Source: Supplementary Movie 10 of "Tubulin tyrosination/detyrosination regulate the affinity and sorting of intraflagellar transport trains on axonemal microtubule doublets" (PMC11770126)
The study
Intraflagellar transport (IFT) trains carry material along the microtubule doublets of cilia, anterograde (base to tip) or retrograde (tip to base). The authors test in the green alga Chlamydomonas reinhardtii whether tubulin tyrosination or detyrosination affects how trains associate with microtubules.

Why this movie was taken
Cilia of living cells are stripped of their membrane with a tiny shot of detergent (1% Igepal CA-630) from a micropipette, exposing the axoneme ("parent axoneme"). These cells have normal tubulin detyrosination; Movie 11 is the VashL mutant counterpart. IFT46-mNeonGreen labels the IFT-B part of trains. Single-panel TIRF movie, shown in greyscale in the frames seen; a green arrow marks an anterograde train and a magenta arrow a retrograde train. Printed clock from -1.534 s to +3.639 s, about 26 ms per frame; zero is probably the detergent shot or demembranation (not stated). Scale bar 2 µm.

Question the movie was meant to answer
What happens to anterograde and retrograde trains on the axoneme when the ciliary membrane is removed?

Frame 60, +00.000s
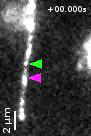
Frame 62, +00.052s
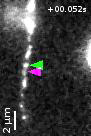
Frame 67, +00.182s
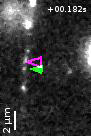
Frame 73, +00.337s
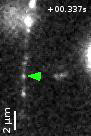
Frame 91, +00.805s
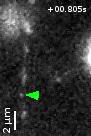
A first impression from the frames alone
The tip pool is lost at once at demembranation, but IFT-B that collects later at the same place is held. Seen: the tip pool present at frame 60 breaks up by frame 62 and is gone by frame 67. From about frame 91, IFT-B trains stop within roughly 0.2 µm of that place, and their pool stays fixed to frame 200. Known: anterograde trains are remodelled at the tip and IFT-B can become diffusible there. Inference: the first pool was mostly remodelled or membrane-confined IFT-B, while the second consists of trains still gripping the doublets because they never disassembled. Stripping would then separate 'opened' from 'train-state' IFT-B, which goes beyond anterograde versus retrograde affinity.

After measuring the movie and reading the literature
Cilium tip dims, then refills, after detergent
In one algal cilium stripped by detergent, the bright transport-protein spot at the tip falls to about a fifth, as most of the shaft also does, and later-arriving trains build a new spot there that stays put to the end of the movie.

First, what is missing. The claim that detergent separates 'opened' from intact trains needs IFT-A, dynein or kinesin labels, bleaching or cryo-ET on stripped tips, and a focus reference. None exists in this movie, and the counts in other movies go against a general rule.

Intraflagellar transport trains walk out along ciliary microtubules, collect at the tip, are rebuilt and return. In the one well-resolved wild-type axoneme (1 of 1), the tip signal falls from about 17,000-19,000 to about 3,000 units in seven frames. A dim, spread residue remains above control (150 +/- 303), so the pool is not gone. Nor is the tip special: it loses at least 79%, while four shaft segments lose 58-86%. It was clipped before the shot, so its true loss may be larger.

The refilling is solid. Three anterograde trains reach the end near frames 90, 110 and 135 and the spot grows from 233 to 639 per row, fixed in place. A search for retrograde tracks leaving it found none in frames 112-200 that matched injected trains of amplitude 40, all 12 of which were found; trains below about 25 would be missed, and one weak score in frames 68-112 is ambiguous.

Optics interfere. The residue broadens from 5 to 14 pixels, and trains dim near the tip, where the spot then reads brighter. Movement or lift of the axoneme could do this.

Elsewhere, the VashL pool largely survives the shot and frays into lasting spots (1 of 1). In Movie 3, three of four tips fade with their cilium, one outlasts its shaft, and none shows a held late pool. Genotype and focus differ, so this limits the claim without showing a tubulin effect.

Train state is untested. In intact cilia the first returning train leaves after 3.1 s on average; the late spot is watched for about 2.3-2.9 s by a printed clock that makes trains run at 4.3 µm/s, twice the usual speed. Lack of departures says little about disassembly, and IFT46 marks IFT-B in both states.

The paper already displays both halves: Fig. 4A plots the tip band ending and the later tip line, and Fig. 2D draws tip material scattering. Its text analyses only shaft trains. Structural work implies full disassembly during turnaround, which this movie does not test.

I conclude, for this axoneme, that general release at demembranation, perhaps exaggerated by focus, was followed by retained anterograde trains running to the end of their track. The cause of both is inferred. Failed turnaround without a membrane remains possible, at about 10%.

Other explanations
A. First reader's version (first pool opened, late pool intact trains), about 12%. For: published tip remodelling; no bright departures. Against: loss not tip-specific, residue stays, VashL pool kept, 1 of 4 Movie 3 tips outlasts its shaft, IFT46 cannot report train state. Decisive tests (IFT-A, dynein, bleaching, cryo-ET) cannot be run. The watch of about 2.3-2.9 s by the printed clock is no longer than the normal mean tip stay of 3.1 s before the first retrograde train, though it could be nearer 5 s if the clock is wrong.
B. Mainly optical: the distal axoneme lifts or thrashes and then settles, about 10%. For: residue widens, trains dim on approach, tip reads bright. Against: compact spots persist mid-shaft, brightening coincides with arrivals, growth continues to frame 200. Likely as a contributor; no focus reference exists to separate it.
C. Fraying of the tip disperses the first pool, about 3% as main cause. For: clear fraying in Movie 11. Against: no resolved side spots in Movie 10.
D. Bleaching: unlikely to explain a seven-frame drop, since the late spot brightens in the same imaging. Splicing: no repeated frames.

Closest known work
Nearest, opened: PMC11770126 (source): same experiment and apparently the same kymograph; anterograde trains retained, retrograde lost; tip release drawn in Fig. 2D. It does not compare the two tip pools. Opened in passages: PMC5662288 (Chien 2017), trains accumulate at the tip, detach from microtubules, split and mix, first return after 3.1 s on average, in intact cilia. Opened in passages: PMC11349379 (Cell 2024), retrograde structure implies complete disassembly at the tip; structural. Not opened: PMC3679542, PMC5451262. Six searches returned no paper describing a tip pool lost and rebuilt on a stripped axoneme. Left as new: only the measurement that the rebuilt spot grows without a bright departure, in one axoneme.

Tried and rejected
First tip box included the scale bar; replaced. One script failed midway; rerun. Tip-specific loss: not supported. Complete loss: rejected. Repeated frames: none. Retrograde departures: searched with injected controls; none of amplitude 40 or more in frames 112-200, one ambiguous weak score of 17.1 in frames 68-112; the same search before the shot is useless because the display is saturated. Movie 3: fixed boxes lose moving cells; the 'Btm tip' box was dropped because its signal came and went. Counting proteins in the late pool: rejected for clipping and position-dependent brightness.

